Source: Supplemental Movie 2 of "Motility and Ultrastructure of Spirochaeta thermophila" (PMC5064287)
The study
The authors use high-temperature light microscopy, together with electron microscopy, to study swimming and cell shape in Spirochaeta thermophila, a thermophilic, strictly anaerobic spirochete. Its flagella (endoflagella) lie inside the cell, between the cell body and the outer membrane, and are inserted at both cell ends.

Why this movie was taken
It is one of several detail views of living cells swimming in a sealed glass capillary at 65°C under anaerobic conditions; another movie gives the overview. The strain is DSMZ 6192, with no mutation; the caption names no added gelling agent. It is a single panel of unlabelled light microscopy in greyscale, with no fluorescent marker; cells are long and thin, about 20 µm on average. Several cells are in view. The frame rate of this file is not stated (another movie of the set was taken at 32 frames per second), and no clock or scale bar is visible in the frames supplied. Which of the two heating set-ups was used is also not stated.

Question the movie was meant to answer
What shape does the cell body have along its length while a cell is swimming?

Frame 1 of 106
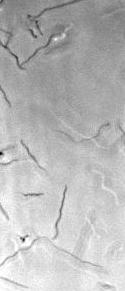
These are living *Spirochaeta thermophila* cells, held at 65°C without oxygen so this thermophilic anaerobe can power its swimming. Each cell is a long, flexible protoplasmic cylinder inside an outer membrane, with endoflagella running between the two and anchored near both ends. In better-studied spirochetes, rotary motors driven by ion flow turn these filaments, and the filaments bend or roll the cylinder against its own stiffness. The whole body thus acts as the propeller: when the motors at the two ends work in a coordinated, opposite sense the cell runs, and when they do not it flexes in place. The movie asks what shape that balance gives the body along its length during swimming.

Here the cells already differ in shape. The cell in the close-up is nearly straight overall but carries a shallow wave, while others curve broadly or form sharp angles, as in the V near the upper edge, which could be one flexed cell or two touching. The short cell below may be a young daughter or a longer cell tilted out of focus; pale outlines are probably cells at other depths. One frame cannot show who is swimming, or whether the waves are fixed helices or travelling bends.

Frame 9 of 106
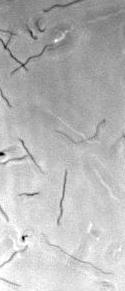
The upright cell is now clearly swimming: it has advanced about a quarter of its length, upper end first. Its leading half stays nearly straight while its trailing half carries bends that change at almost every frame. Flagellar torque is therefore probably deforming the rear into a rolling helix or a travelling wave, which pushes the cell forward. The shape changes too fast between frames to tell which, or to read a wave direction.

Other cells show how flexible the cylinder is. The pale cell on the right loses its sharp kink, and the material near the top edge briefly closes into a ring and then reopens as a hook.

The earlier V was two cells, since they now cross as an X. The arch near the bottom has likewise parted into two cells withdrawing in opposite directions. They may have been overlapping cells or daughters finally separating; no division site is resolved.

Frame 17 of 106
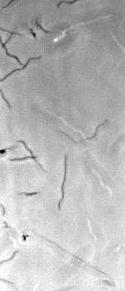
The upright cell keeps running, upper end first, and gains roughly another 0.3 body length without reversing. Its shape stays polarised, with a nearly straight front and bends confined to the rear half. Those bends swell, almost flatten, then return within a few frames. A round, uniform helix rolling in place would keep its width in projection, so the rear is probably a flattened wave, or only part of a helical turn, rotating in and out of the viewing plane. The sampling is still too coarse to give its direction.

One of the X-forming cells shows the same layout. It slides away with its lower-left end leading and straighter, while its trailing end stays kinked, so this shape probably goes with directed swimming.

Bending alone does not move a cell. The short cell keeps flickering in place, and the oblique cell repeatedly hooks its upper end while its lower end barely shifts, perhaps from uncoordinated motors or surface attachment. A neighbour glides across it, probably at a slightly different depth.

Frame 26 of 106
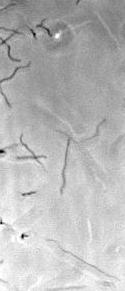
The upright cell keeps its polarised running shape, straight in front with shallow, changing bends behind, and gains about another quarter of its length. Its front meets the left arm of a curved cell without visibly bending or turning; they may lie at different depths.

The long, thin cell near the bottom gives independent support. It slides toward its lower-right end, which leads nearly straight, while its rear develops a curve. A straight leading part thus recurs in running cells, perhaps because the motors at the two ends hold front and rear in different shapes, as in other spirochetes.

In the close-up, the departing cell withdraws its kinked rear slowly toward the lower left. The neighbour's free end changes from zigzag to S to hook, then separates from it late in the interval. The contact was probably overlap or light touching. The large, rapid reshaping suggests active bending, but passive dragging during contact could contribute.

The oblique cell again reshapes its upper end with little displacement.

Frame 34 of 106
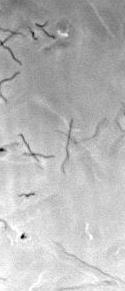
The upright cell's run continues without a reversal: it gains about another third of its length, with a nearly straight front and a rear that is kinked or lightly hooked. Its leading third or so has now crossed the curved cell, which keeps its position and overall shape. This supports the earlier suggestion that they lie at slightly different depths, so the straight front is not produced by contact.

The neighbour crossing the oblique cell weakens any general rule. It glides rightward by roughly a quarter of its length, yet its leading end curls, flattens and tilts. A straight front is therefore common but not required for progress, perhaps because motor coordination differs among cells.

In the close-up, the upper cell's visible end changes from a J through S and zigzag shapes to nearly straight, while its crossing point hardly moves. With its neighbour's end now clear of it, continued reshaping favours internal flagellar torque over dragging. The short cell also alternates between straight and wavy without travelling.

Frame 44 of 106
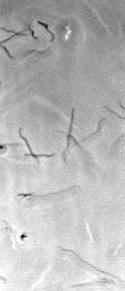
The oblique cell, which until now mostly flexed in place, begins a slow advance of about 0.15 body length, upper end first. That end stays bent or hooked while the rest is fairly straight, the reverse of the upright cell's layout. Bending and progress therefore coexist, and firm attachment becomes less likely; perhaps its motors are only partly coordinated. The neighbour crossing it has nearly stalled.

The upright cell meanwhile gains about 0.2 body length, again with a straight front and a changing rear. A long cell that sharpens beside the short one moves rightward by about 0.3 body length as a shallow bow, so a run does not require large visible bends, though finer waves could be lost to blur.

In the close-up, the lower cell finishes withdrawing to the left, its rear tip still bending. The upper cell first flexes between S and nearly straight shapes, then also withdraws leftward, mainly in the second half. Its motors may have shifted from flexing to a run.

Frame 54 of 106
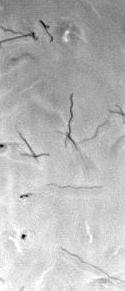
The neighbour crossing the oblique cell has reversed. After its rightward glide and stall, it backs leftward by about 0.15 to 0.2 body length, mostly in the second half of the interval, while its free right end keeps bending. In better-studied spirochetes, reversal follows a coordinated switch of the motors at both ends, and that is a likely cause here. The oblique cell's brief advance has stopped: its hooked upper end straightens without further progress, so straightening alone does not produce a run.

The long cell beside the short one separates from it, running rightward by about 0.4 body length. As it sharpens, small, short waves appear, clearest in its rear, with a straighter front. The shallow bow noted earlier therefore probably hid finer propulsive waves in blur.

The upright cell gains another quarter length or so, front straight until the last frame, when small waves reach nearly to its tip. The straight front is thus not a fixed rigid segment, and flagellar torque may deform it too.

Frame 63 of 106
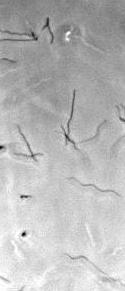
The long horizontal cell gives the clearest answer so far about body shape. It runs rightward at a fairly steady pace, gaining about 0.3 body length, and ends with smooth, shallow waves along most of its body, including the front. A running cell can therefore carry undulations throughout, so a straight front is one possible swimming shape. These waves probably reflect flagellar bending of the cylinder; whether they roll or travel remains unresolved. Its path also tilts downward.

The upright cell nearly stalls, its tip advancing only about 0.05 body length. Its front straightens almost at once, so the waves near its tip were brief and straightness does not guarantee thrust. Weaker or less coordinated motor output is likely, though drag from the cells it crosses could contribute.

The neighbour crossing the oblique cell backs up another 0.2 body length, so its reversal is sustained. The oblique cell bows and restraightens in place. The bottom cell's visible upper-left end hooks and kinks repeatedly with little net travel.

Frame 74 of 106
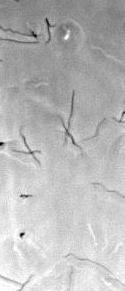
The long horizontal cell shows that steady swimming does not need a constant visible waveform. It runs rightward at an even pace, gaining about 0.45 body length until its front leaves the view, while its visible body goes from wavy to almost straight and back to wavy. Flagellar torque probably continues throughout. A flattened wave turning edge-on would explain the fading, as suggested for the upright cell's rear, though blur could also hide shallow bends.

The upright cell makes no net progress. Its front briefly throws itself into a zigzag, pulling the tip back, then straightens and the tip returns. Such bending thus need not yield thrust, perhaps because its motors are poorly coordinated.

The oblique cell slips lower end first by roughly 0.15 body length, undoing its earlier advance, while its trailing upper end bends and hooks. A motor reversal is possible, but drag from the crossing neighbour, whose own backing has slowed, is not excluded. The short cell still flickers in place.

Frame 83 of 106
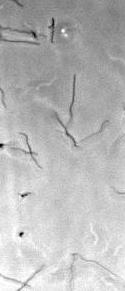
The upright cell has resumed its run, so its stall was temporary. After barely moving at first, it gains roughly 0.3 body length, upper end first, and its rear draws almost clear of the place where it crossed two other cells. The straight front and bent rear are back, while the zigzag is not. Restored motor coordination is a likely cause, though release from drag at the crossing could have helped.

One of those two is the curved cell. The other lies diagonally over the curved cell's left arm, which persists beneath it as a fainter line. This diagonal cell slides slowly along its own axis, up and to the left by about 0.15 body length, as its blurred rear comes into focus.

A cell entering from the lower left adds another running example: its nearly straight leading end glides steadily up and rightward past a neighbour. The long horizontal cell also continues rightward out of view.

By contrast, the oblique cell makes little progress. Its upper end repeatedly hooks to the left and straightens, while its lower end hardly shifts. Flagellar torque probably drives this local bending without coordinated thrust along the body; a rotating hook seen in projection and a side-to-side beat remain indistinguishable. Its crossing neighbour backs only slightly further.

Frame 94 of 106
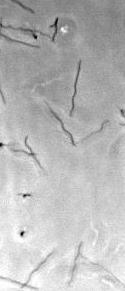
Directed swimming continues in cells now clear of their neighbours. The upright cell gains roughly another quarter of its length, upper end first, with a straight front and small bends that change behind it. It holds this shape after its whole body has left the crossing, so contact is not needed to produce it. The cell entering from the lower left advances about 0.3 body length and keeps shallow waves behind a fairly straight leading part. A second cell sharpens across the bottom cell's upper end, sliding upward by about a quarter of its length with only slight waves. Coordinated motors could drive all three.

The oblique cell also begins to travel, lower end first by about 0.2 body length, mostly in the second half of the interval, while its trailing upper end keeps hooking.

The curved cell stays in place, its right end changing between hook, straighter and zigzag forms. The diagonal cell overlying its left arm makes the pair look like one long V, but the arm is still visible as a fainter line, and the curved cell alone measures roughly 1.2 upright-cell lengths, within the range of a single cell. The diagonal cell slides only about 0.1 body length up and left, although changing bends occupy much of its body. Its thrust is probably poorly coordinated, or drag between the overlapping cells slows it.

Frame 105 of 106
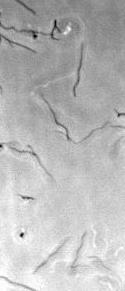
Running cells keep two regimes along the body to the end: a fairly straight leading part and a reshaping rear. The upright cell gains another 0.3 body length this way, ending with only a slight rear hook. The cell from the lower left advances about 0.4, clears its neighbour and carries only shallow waves. The second rising cell adds about 0.25.

The oblique cell continues its glide, lower end first by about 0.25 body length, straighter in front, while its trailing upper end hooks and unhooks. Its crossing neighbour barely shifts, so drag explains this poorly; flagellar thrust is more likely, perhaps after a motor reversal.

The diagonal cell passes through large, changing S-bends yet slides only about 0.15 body length up and left. As its rear end withdraws, it uncovers the bottom of the curved cell, a thin line that runs on into the right arm and, more faintly, into the left arm beneath. These are therefore two cells overlapping at slightly different depths. The curved cell itself has not travelled, perhaps because its motors oppose each other or because it adheres to the glass.

Swimming shape is thus dynamic and often polarised, but this movie leaves rolling and travelling waves unresolved.

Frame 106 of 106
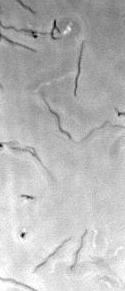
The diagonal cell reshapes its body within a single frame step, while its rear tip hardly moves. Flagellar torque is therefore probably still bending the cylinder with little coordinated thrust. The sharper kinks in its rear half give way to a smoother S-shaped wave that reaches further toward its leading end. The bends now lie about as far from their old positions as half the distance between them, so they could have moved toward either end, rolled, or been replaced. This one step shows why wave direction cannot be read here. The curved cell beneath keeps its place; its thin lower part, just beyond the diagonal cell's rear tip, is only a little fainter.

The upright cell loses its slight rear hook and is almost straight along its whole length, advancing only a few percent of a body length. This fits the earlier pattern of a straight front with a rear that bends and flattens repeatedly.

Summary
*Spirochaeta thermophila* swims by deforming its own body. In better-studied spirochetes, motors near both ends turn endoflagella beneath the outer membrane, and the filaments bend or roll the flexible cell cylinder; directed runs need the two ends' motors to turn in opposite senses [PMC7225975]. Coordinated motors probably produce runs here, and poorly coordinated ones flexing in place.

Times are frame numbers, since the frame rate is unstated. The upright cell ran about 2.6 body lengths in one direction over frames 1–106. It nearly stalled in frames 54–74, when its front briefly made a zigzag, and resumed by frame 83. The long horizontal cell ran steadily rightward in frames 44–74, wavy and nearly straight by turns. The neighbour crossing the oblique cell glided rightward, stalled by frame 44, then backed up through frame 63. The oblique cell mostly flexed, with a small advance in frames 34–44 and glides the other way in frames 63–74 and 83–105. The curved cell kept its place throughout while its right end flexed. A diagonal cell slid slowly over its left arm, clearest in frames 74–106. The short cell stayed put but came to look shorter and darker over the first half, so it is probably a longer cell tilting out of the plane.

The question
The movie answers partly. A swimming cell has no single fixed shape. Most often its leading part is fairly straight while its rear carries shallow, changing bends, as in the upright cell (frames 1–54 and 83–105) and the cell from the lower left (frames 83–105). In the upright cell the rear swings sideways roughly two to four times as far as the front half. This is not a rule: waves reached nearly to the upright cell's tip at frame 54, the horizontal cell was wavy along most of its length at frame 63, and the crossing neighbour advanced with a curling front (frames 26–34). The upright cell was almost straight at frame 106. Companion movies of the same study, described as showing one cell spiral-like over its whole length and another approximately straight, agree that several shapes occur. Whether the bends are rolling helices, flattened waves or travelling waves is unresolved, because shape changes too much between frames.

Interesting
1. The straight-front, bent-rear layout persisted after the upright cell cleared its neighbours (frames 83–105). The motors at the two ends may impose different shapes. I am confident of the pattern, less of the cause. High-speed three-dimensional imaging could test whether the layout swaps ends at reversal.

2. Strong bending often gave little travel, as in the oblique cell before its glides and the stalled upright cell (frames 63–74). Uncoordinated motors are plausible, and surface attachment or drag could contribute. My confidence is moderate. Tracking isolated cells on non-stick surfaces, and mutants in chemotaxis signalling if they can be made, would separate these.

3. The diagonal cell bent much of its body in large S-shapes, yet in frames 83–105 it travelled only about half as far as the upright cell, whose bends were smaller and kept to the rear. Large bends may waste torque, or contact with the curved cell beneath may slow it. I am confident that these are two overlapping cells, because the curved cell's left arm stays visible as a faint line; my confidence in the cause is low. Measuring bend size against speed in many isolated cells at a higher frame rate could decide.

